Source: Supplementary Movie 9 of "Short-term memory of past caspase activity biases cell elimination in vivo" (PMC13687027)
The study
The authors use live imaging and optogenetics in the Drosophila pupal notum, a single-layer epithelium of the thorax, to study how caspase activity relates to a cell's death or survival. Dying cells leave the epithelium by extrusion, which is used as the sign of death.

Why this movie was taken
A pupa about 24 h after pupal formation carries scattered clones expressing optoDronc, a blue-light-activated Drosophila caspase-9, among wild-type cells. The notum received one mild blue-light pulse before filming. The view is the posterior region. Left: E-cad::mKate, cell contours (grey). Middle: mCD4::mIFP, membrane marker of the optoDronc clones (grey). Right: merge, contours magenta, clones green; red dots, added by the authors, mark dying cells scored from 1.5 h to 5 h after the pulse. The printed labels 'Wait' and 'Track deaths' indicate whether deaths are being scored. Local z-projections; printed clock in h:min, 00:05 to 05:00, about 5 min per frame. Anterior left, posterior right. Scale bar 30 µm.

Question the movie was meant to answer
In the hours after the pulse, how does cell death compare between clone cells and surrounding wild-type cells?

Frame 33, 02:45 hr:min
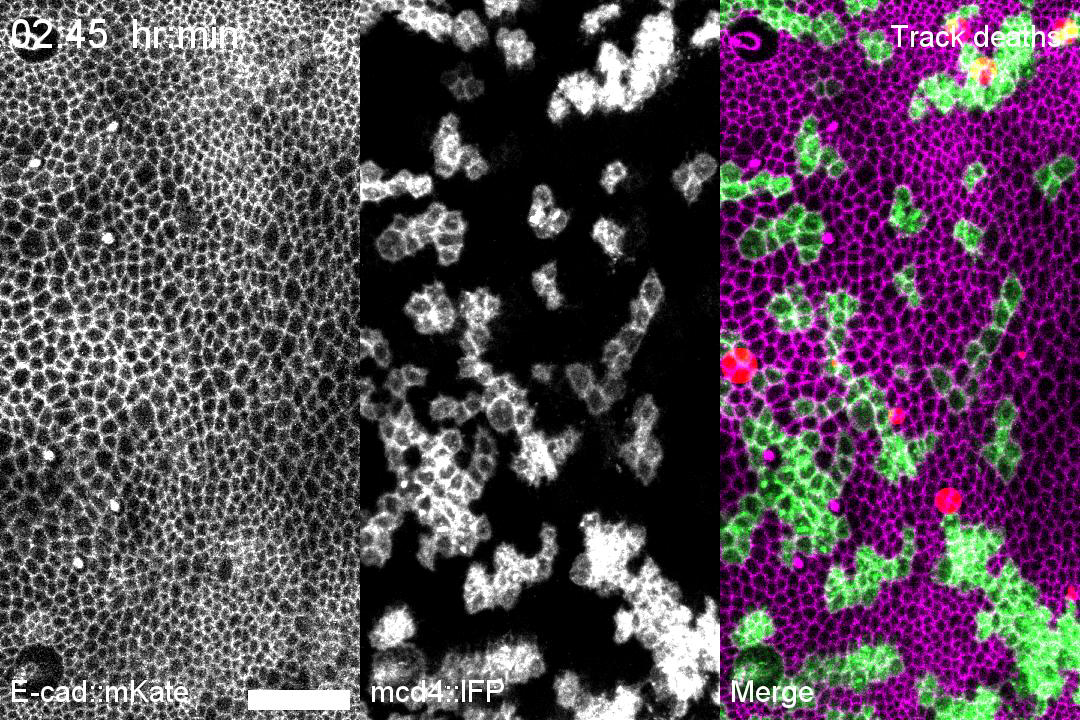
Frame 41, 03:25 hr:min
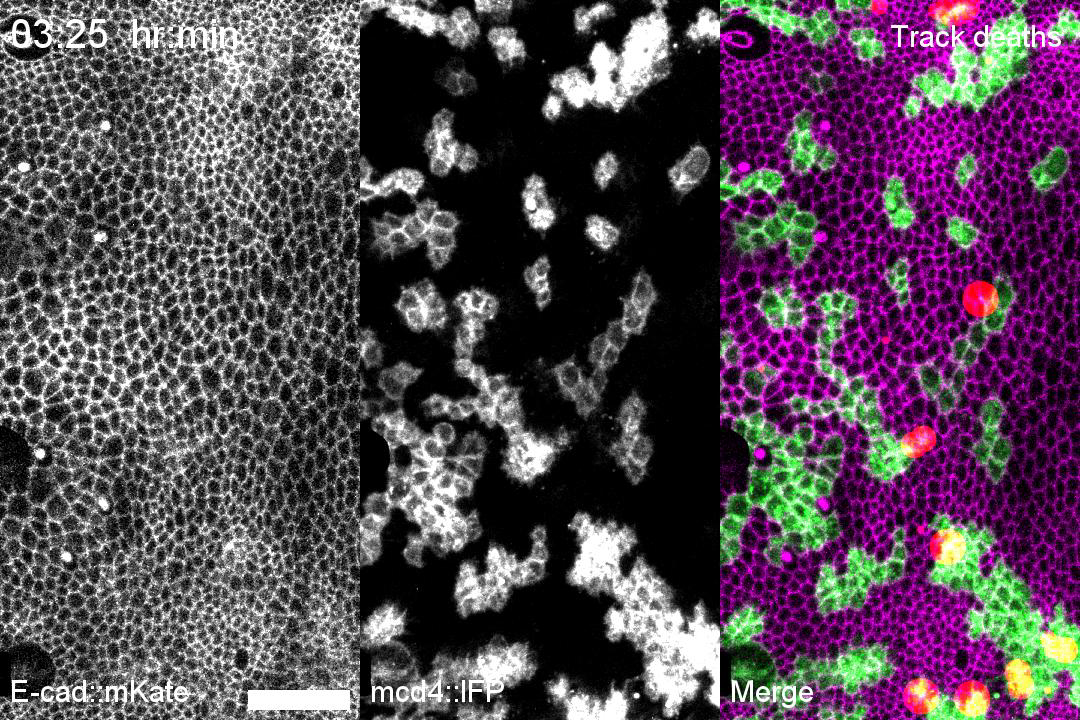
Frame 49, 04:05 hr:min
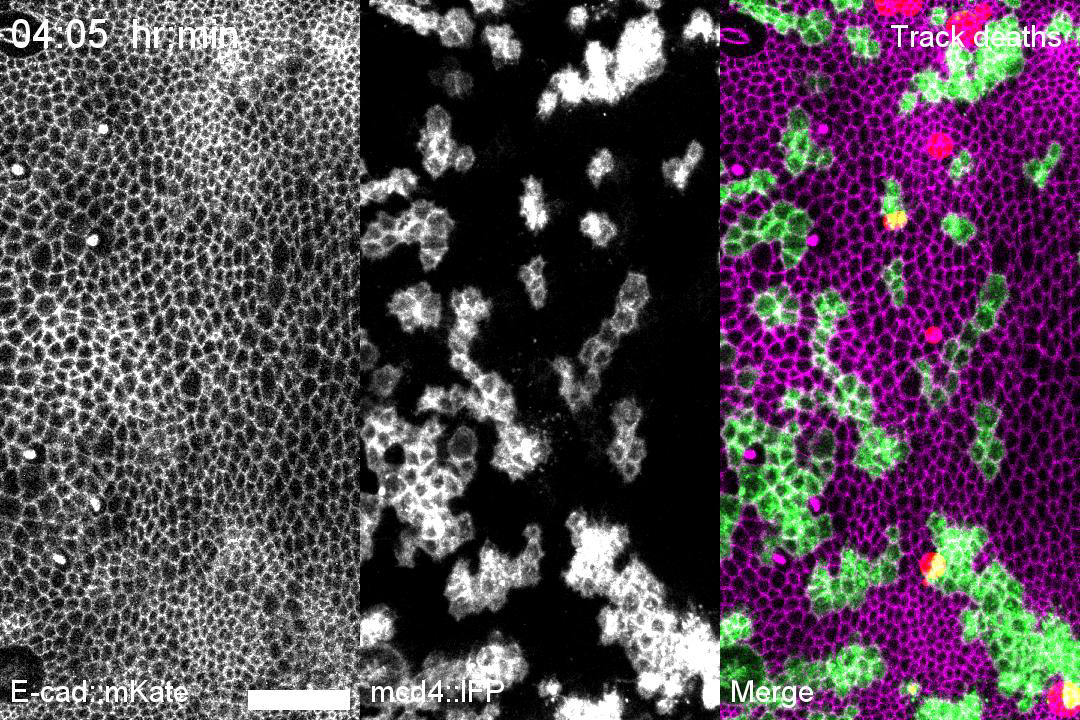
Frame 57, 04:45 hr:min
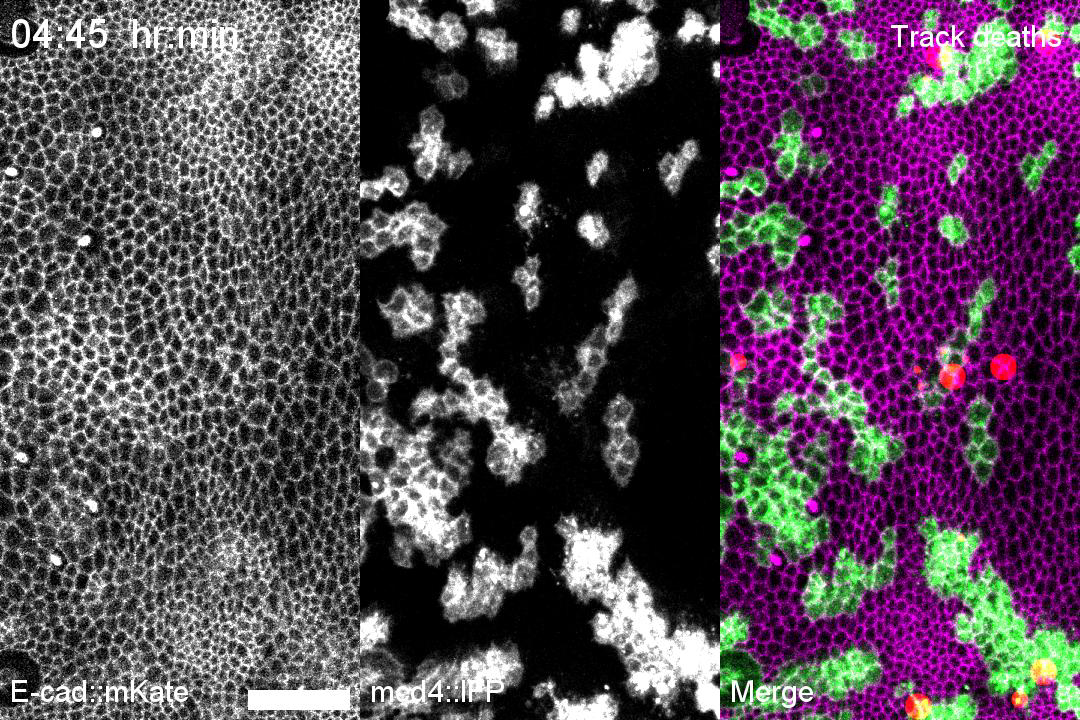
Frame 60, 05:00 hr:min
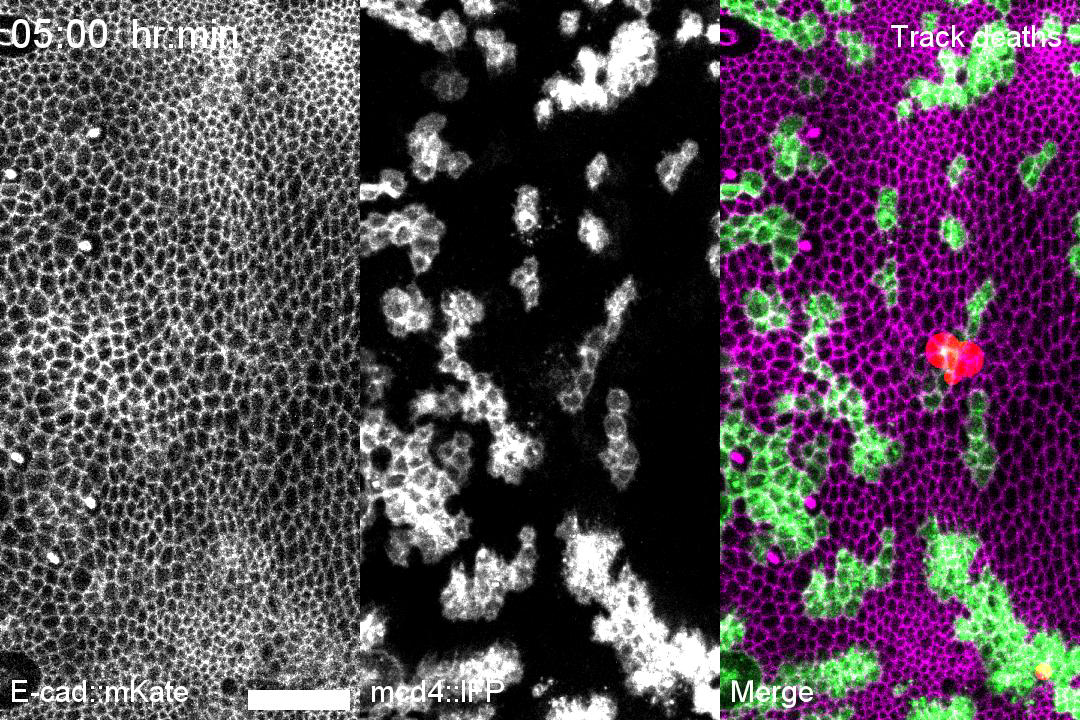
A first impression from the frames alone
Both daughters of a division that took place hours after the pulse die together within about an hour of mitosis. Seen: one clone cell rounds up by 03:35 and is two outlines by 03:40. Both outlines narrow by 04:05, both sites are marked from about 04:15, and by 04:40 only mIFP specks remain under closed E-cadherin outlines. Known: daughters inherit cytoplasm, so they share inhibitors, Dronc and any active caspase. Inference: the death decision was made before or during mitosis and was inherited, or birth from a recently stressed cell sensitises both daughters. A cell could then carry a caspase history through division, and its lineage would carry the outcome. The background does not predict this.

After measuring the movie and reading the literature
Newborn sister cells can be eliminated together
In fly skin primed by a mild pulse of a cell-death enzyme, 2 of 15 followed divisions of marked cells were clearly followed by loss of both daughters within about an hour, too few to show that a decision to die was inherited.

The decisive test, sisters against equally close non-sister clone cells, could not be run, so cause remains untested. What can be said is a count: of 15 clone-cell divisions followed in this movie, 2 were securely followed by loss of both daughters, 2 probably, 3 were unresolved and 8 gave two apparent survivors.

The first reader's event is real. A cell at the tip of the posterior clone arm rounds up in frames 41-43 and has cleaved by frame 44 (03:40), with a bright mIFP interface and two E-cadherin outlines. Both daughters stay identifiable, turn narrow and bright, and break into specks under closing junctions by frames 54-56. Two author marks appear there, first visible at frame 51. The sisters are lost about 50-60 min after birth, almost together.

In a second, three-cell clone, the lower cell divides in frames 17-19 and only the two upper cells remain by frame 31. Its E-cadherin outlines are less clear.

Does this show an inherited decision? It cannot be told. On the secure cases alone, pairing is unlikely by chance (p about 0.009); a pessimistic fill-in of the unclear divisions gives 0.36, an intermediate one 0.03. The count is post hoc, by eye and not matched for position. At least one other cell of the same arm is also marked soon after, so a shared neighbourhood and shared exposure suffice. There is no caspase sensor here. Early narrowing is no death signature, because survivors narrow too.

Other movies did not settle it: 0 of 3 opened could be scored. In Movie 3, close death pairs occur with and without optoDronc activation, with no common mitosis evident in the short histories visible.

The paper reports more clonal death and a memory of a few hours, argues against long-lived active caspase, and notes in Methods that some dying cells divide. I found no sister analysis in the passages read or the supplement searches; no figure image was available. Because deaths are divided by cell number at 1.5 h, a mother that divides later can give two deaths for one counted cell. Whether this biases the ratio was not measured.

Similar sister fates independent of proximity are described in cisplatin-treated cancer cells (PMC6299096, abstract only). Best reading: shared place and exposure (about 65%), with carriage of a death-prone state through mitosis a minority view (about 20%). Sister versus non-sister comparison in the authors' tracked GC3Ai movies could test it.

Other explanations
(1) A death-prone state carried through mitosis and causing the concordance beyond what neighbours share (about 20%). For: 2 of 15 divisions securely lost both daughters, 8 lost neither, none securely lost one; counting only those 10, random allocation of 4 deaths gives two complete pairs with p about 0.009. Against: 3 divisions are unresolved and 2 only probable. A pessimistic fill-in (2 both-dead, 5 one-dead, 8 alive) gives p about 0.36; 4 both-dead, 3 one-dead, 8 alive gives about 0.03. The count is post hoc, unblinded, incomplete and not corrected for position, and this movie has no caspase sensor. (2) Mitosis itself favours loss, because newborn cells are small and crowded (about 10%). For: several marked clonal deaths have a division in the preceding 1-2 h. Against: 8 of 15 clone divisions gave survivors, and survivors narrow too. Thirty-two wild-type candidate divisions were shown and no paired loss was noticed, but they include false candidates and were not scored against the discs. (3) Abnormal mitosis, such as aneuploidy or light damage (about 4%): the division looks normal, ploidy untested. (4) Wrong tracking or projection artefact (about 1%): excluded for the target by 5-min tracking in both channels, less firmly for the second case.

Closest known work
Only one paper was opened: PMC13687027 (source). Same movie, priming and excess clonal death; differs in having no sister or lineage analysis found. What is left as new is only the description: 2 of 15 followed clone divisions with both daughters secured as lost within about an hour. Nearest in concept, not opened (abstract beginning seen): PMC6299096, colon cancer cells under cisplatin, where sister fates were similar whether they divided before or after drug and did not arise from proximity; differs in being cultured cells and a drug. Seen as search results only, not opened: PMC12469175 (inheritable cell states and drug persistence), PMC4461398 (caspase threshold and fractional killing), PMC10323232 (DeXtrusion, automatic detection of notum extrusion). No report of sister co-extrusion in the Drosophila notum turned up in six searches, which match titles and abstracts only.

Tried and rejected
Automated mitosis detection by watershed gave 307 candidates, many false, so only the strongest were kept and judged by eye. Automated daughter-area tracking failed on shrinking daughters, merged the two in the second case and jumped between cells in several wild-type cases, so it does not support early shrinkage as a sign of coming death; survivors narrow too. Disc counting was ambiguous where discs merge or overlie bright clones, labels or the scale bar. Close death pairs in Movie 3 could not be assigned to common mothers; a closer view returned no picture and was not used. The chance test gave p of 0.009, 0.03 or 0.36 depending on how unclear divisions are filled in, so it decides nothing.

